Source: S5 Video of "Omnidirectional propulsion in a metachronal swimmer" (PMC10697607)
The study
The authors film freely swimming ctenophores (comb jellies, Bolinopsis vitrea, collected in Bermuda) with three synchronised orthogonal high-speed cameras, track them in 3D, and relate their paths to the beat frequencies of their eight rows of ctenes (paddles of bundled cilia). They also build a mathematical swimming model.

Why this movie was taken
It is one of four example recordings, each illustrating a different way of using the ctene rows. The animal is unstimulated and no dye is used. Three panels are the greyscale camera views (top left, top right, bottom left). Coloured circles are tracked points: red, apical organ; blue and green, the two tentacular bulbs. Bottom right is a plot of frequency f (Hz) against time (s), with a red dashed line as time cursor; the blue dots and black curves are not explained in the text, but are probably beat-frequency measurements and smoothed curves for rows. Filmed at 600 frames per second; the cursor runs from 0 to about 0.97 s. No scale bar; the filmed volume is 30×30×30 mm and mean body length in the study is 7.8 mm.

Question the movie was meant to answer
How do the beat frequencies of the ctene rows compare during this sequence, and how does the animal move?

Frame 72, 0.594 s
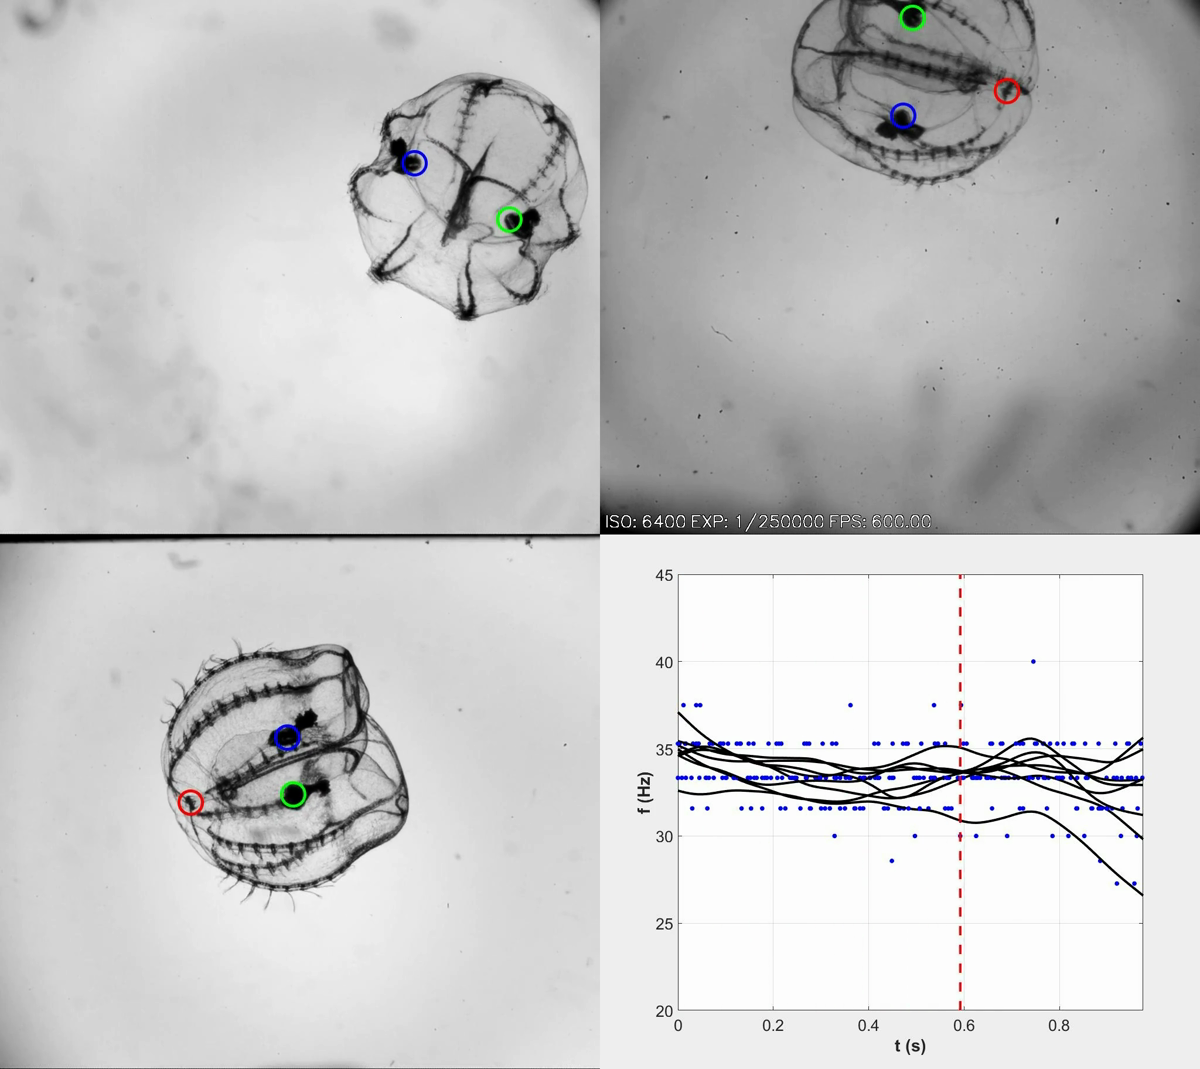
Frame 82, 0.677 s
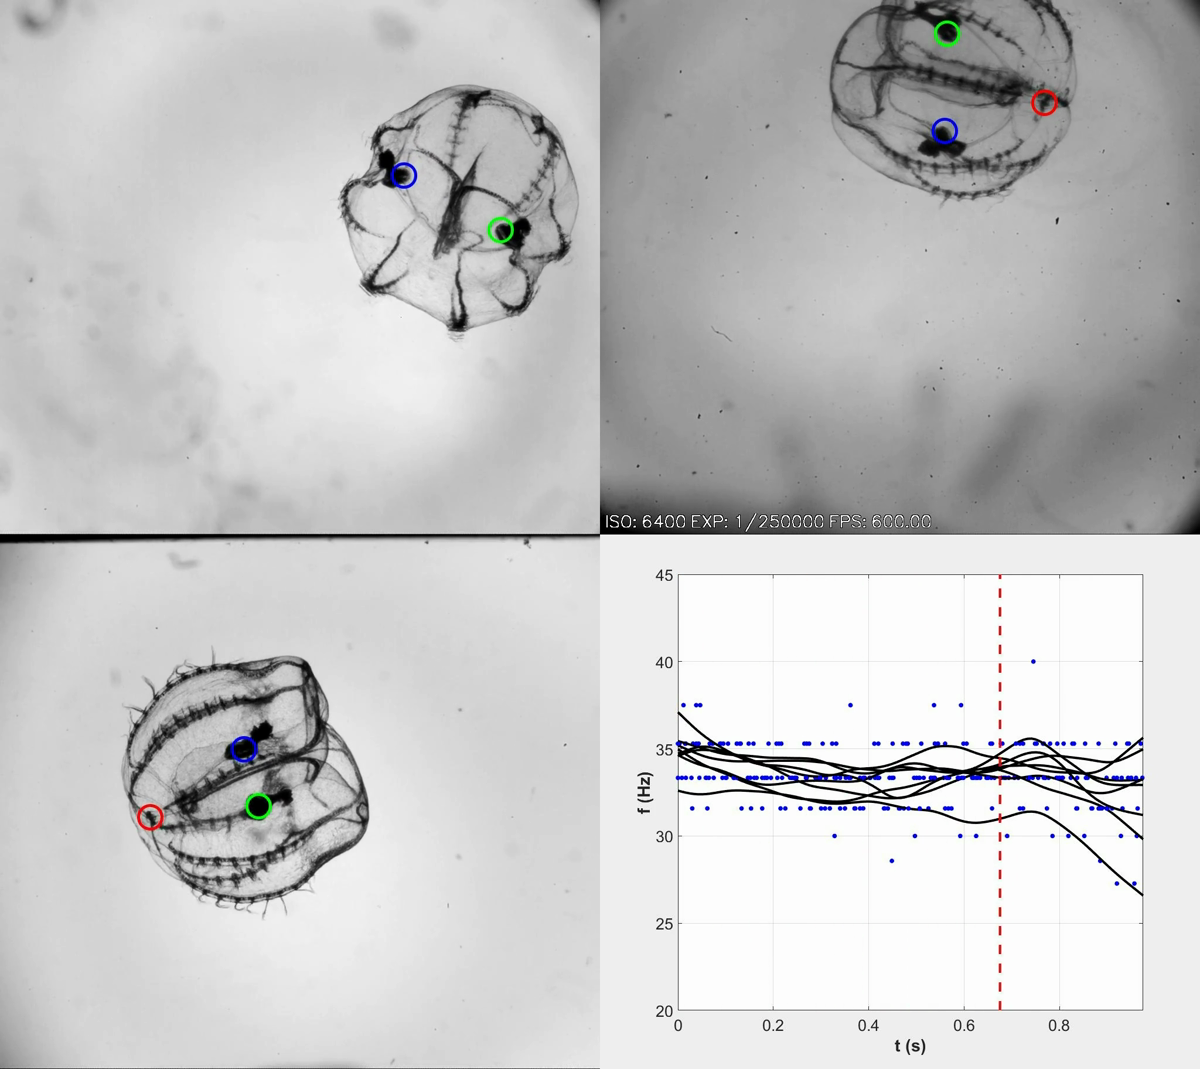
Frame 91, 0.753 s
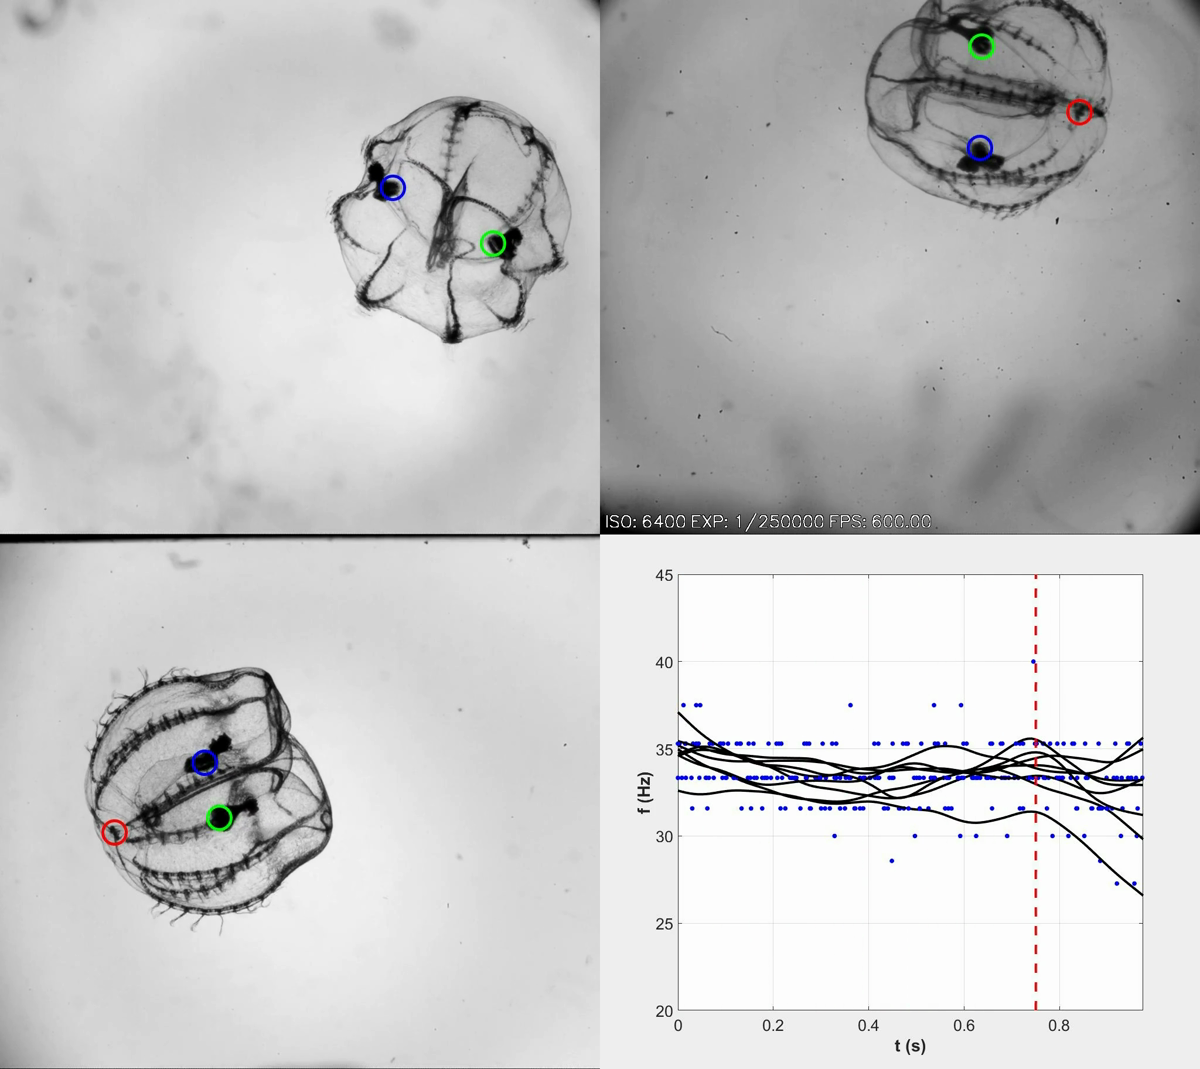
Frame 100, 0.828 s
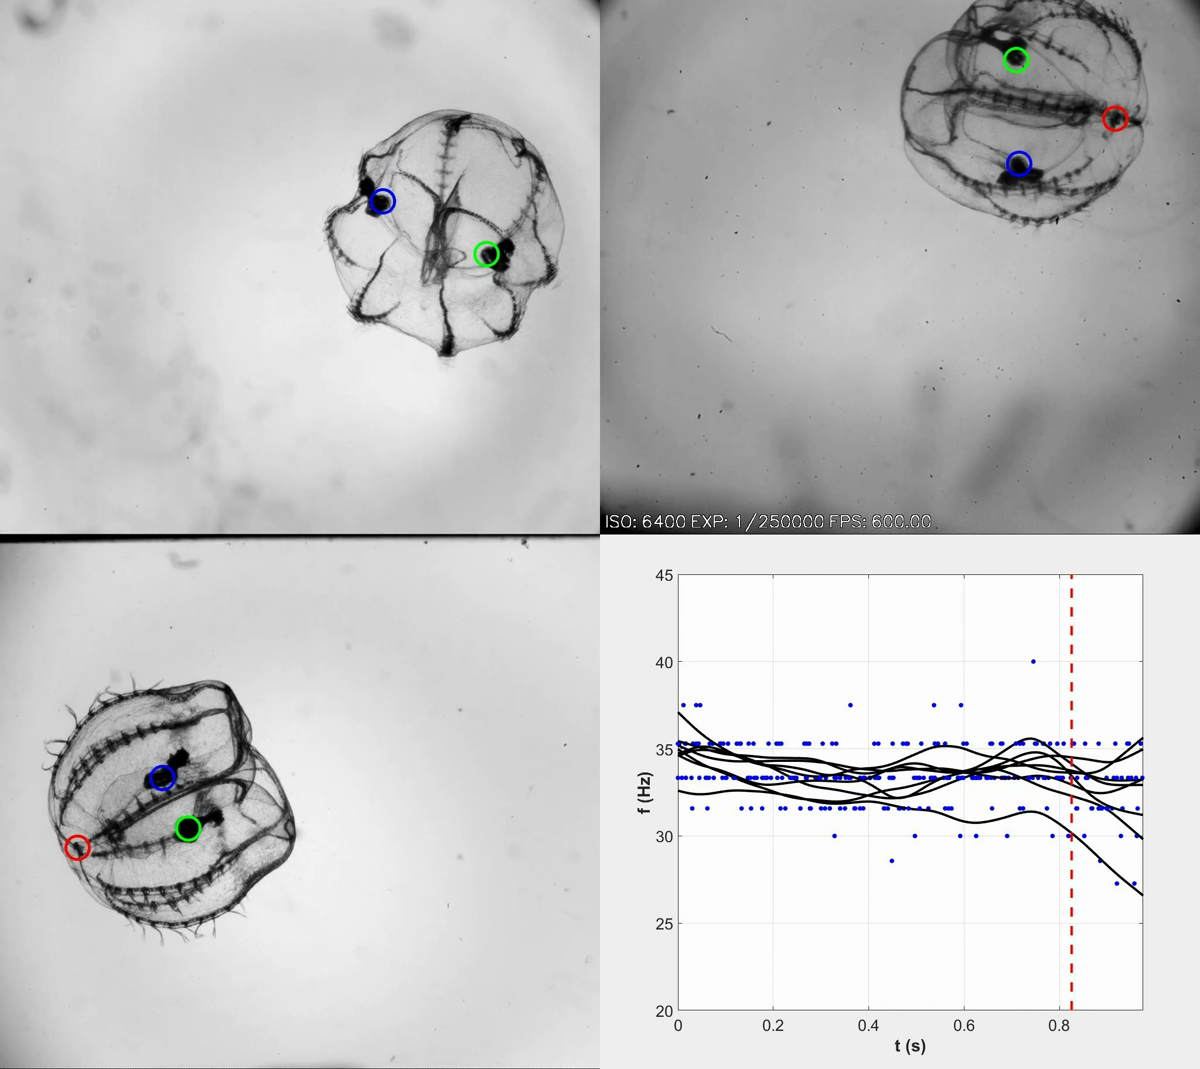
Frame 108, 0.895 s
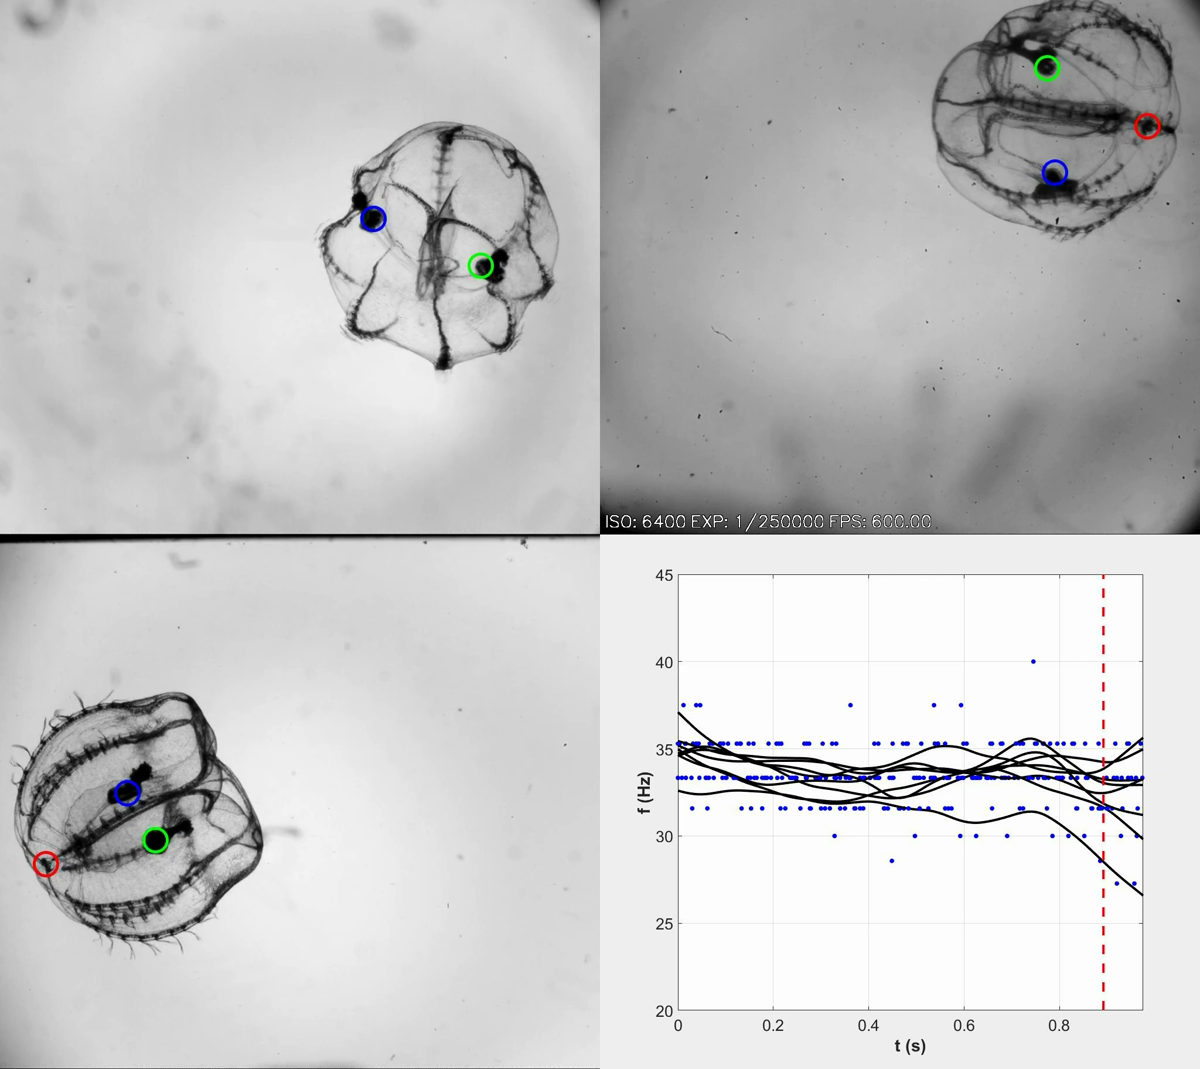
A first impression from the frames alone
One row slows by nearly a quarter while most others hold their rate. Seen: the lowest fitted curve separates at about 31 Hz, recovers slightly near 0.75 s, then falls to about 27 Hz. Beat points step down through 30, 28.6 and 27.3 Hz. Earlier notes found one outer profile row slowing from about 33 to 30-31 Hz, which may be this row or the second falling one. Known: balancer clusters pace the rows, but excitability along a row can also be modulated. Inference: in an unstimulated animal this suggests local control of one row, possibly its local pacemaker failing, or the start of a steering manoeuvre that the record cuts off.

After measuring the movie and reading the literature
One comb row splits into two beat rates
In a comb jelly said to beat all eight comb rows alike, one row on the inner side of a slow turn falls behind, and in this one clip only the front (apical) half of that row slows, to about 29-30 beats per second, while its rear (mouth-side) half keeps about 33.

Limits first: this is one row in one animal, once, and nothing here tests the cause.

A comb jelly steers by beating its rows of ctenes faster on the outside of a turn. The authors offer this clip as the opposite case, all eight rows alike and roughly straight swimming (schematic in Fig 6). Yet in its own plot one curve falls after 0.75 s to about 27 Hz and a second to about 30 Hz, while five stay near 33 Hz or above.

The fall is real. The last six low beat dots follow one another by exactly their own periods, so they are one row timed beat by beat. Its size was overstated: 33.3 to 27.3 Hz is 18%, and 26.6 Hz is only the end of a spline. The row is the bottom profile row in side view, also slowest end-on at 30.6 Hz at 0.84 s. The body axis swings 24 degrees in a second, nose toward that row, so it is on the inner side and the clip is a gentle turn. Turning was steady before the steep fall, so that fall did not start it.

The new part is where along the row the slowing happens. Cut into six bins from apical to oral at 0.71-0.90 s, the row reads 29.7, 29.1, 29.4, 32.6, 32.8, 32.8 Hz by autocorrelation and 29.7, 29.0, 30.8, 32.5, 32.8, 32.9 by a harmonic fit. Two neighbouring windows agree. The top row is uniform along its length, and synthetic waves are recovered. The animal swims apical organ first and oral ctenes lead the wave, so apical ctenes appear to drop beats arriving from the mouth end.

Several results count against this. The pixel average ends at 29-30 Hz, above the plotted 27.3. The boundary bin depends on the estimator. Early bins are noisy. The phase break has gone by frame 109, and the gap narrows in the last window. Sampling at 120 Hz aliases harmonics, and another row behind the outline is not excluded.

Plain quadrant steering, the paper's mode 3, remains the main rival. The probable partner row holds 33.3 Hz at 0.84 s but may fall later. No single row falls away in 3 other movies with plots, by eye; the split was not measured there. The paper plots the fall in S5 without comment in the passages read; S1 Text validates other sequences. Slower inner rows are known; a row at two rates is what is left as new, unless older reversal studies I could not read describe it.

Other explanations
1. Ordinary mode 3 steering: the inner quadrant's two rows both slow (30%). For: slow row is inside the turn; a second curve falls to 29.8 Hz. Against: the probable partner row (TL5, identity inferred from the bulbs) is 33.3 Hz at 0.84 s and 32.4 at 0.90 s, although a chirp fit lets it fall 34->31.5, which leaves a late pair slowing open. It does not by itself explain the split along the row.
2. Overlap of another row, or aliasing, makes the split (12%). For: coarse sampling, crowded lower side. Against: two estimators and synthetic spiky waves. A second row projecting over the outline is not excluded.
3. Mixed rows or missed beats in the authors' dots (3%). Against: exact chain and pixels. A missed beat doubles a period.
4. Spline end effect explains only 26.6 v 27.3 Hz; the supplement confirms a fitted spline.
5. Gravity reflex through a balancer, or mechanical load in the turn: not testable here.

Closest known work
PMC10697607 (opened, passages; Fig 6, S1 Text, reviewer file): same clip; slower inner rows and quadrant pairing are its own result. New here: one row of a mode 4 clip slows, and its apical half separates from its oral half.
PMC12912722 (opened, passages): Mnemiopsis balancers pace comb rows through ciliated grooves and change rate with tilt. Differs: immobilised larvae, balancer cilia, no rates along a comb row in the passages read.
PMC10272528 (abstract in search only): transmitters and NO alter ctenophore cilia beating; a possible local brake, no swimming turn.
PMC7576154 (abstract in search only): ctene bending and thrust; no comparison along or between rows in the abstract.
Older ctenophore work on reversed beating and wave conduction is not in this open set and was not read, so beat dropping along a row may already be known there.

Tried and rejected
Periodogram without strong high-pass: bottom row swamped by outline drift. 32 Hz phase tracking: pulled to its centre, synthetic 31->27 Hz read as 29.4. Chirp fits: R2 0.08-0.60, conflicting, hints only. Right-hand camera maps too noisy. Full decoding of dots into eight chains: not possible, dots overlap. First kymograph script failed, rerun. My earlier version put weak quadrant steering first at 65% and the within-row case at 25-30%; the bin test changed that.

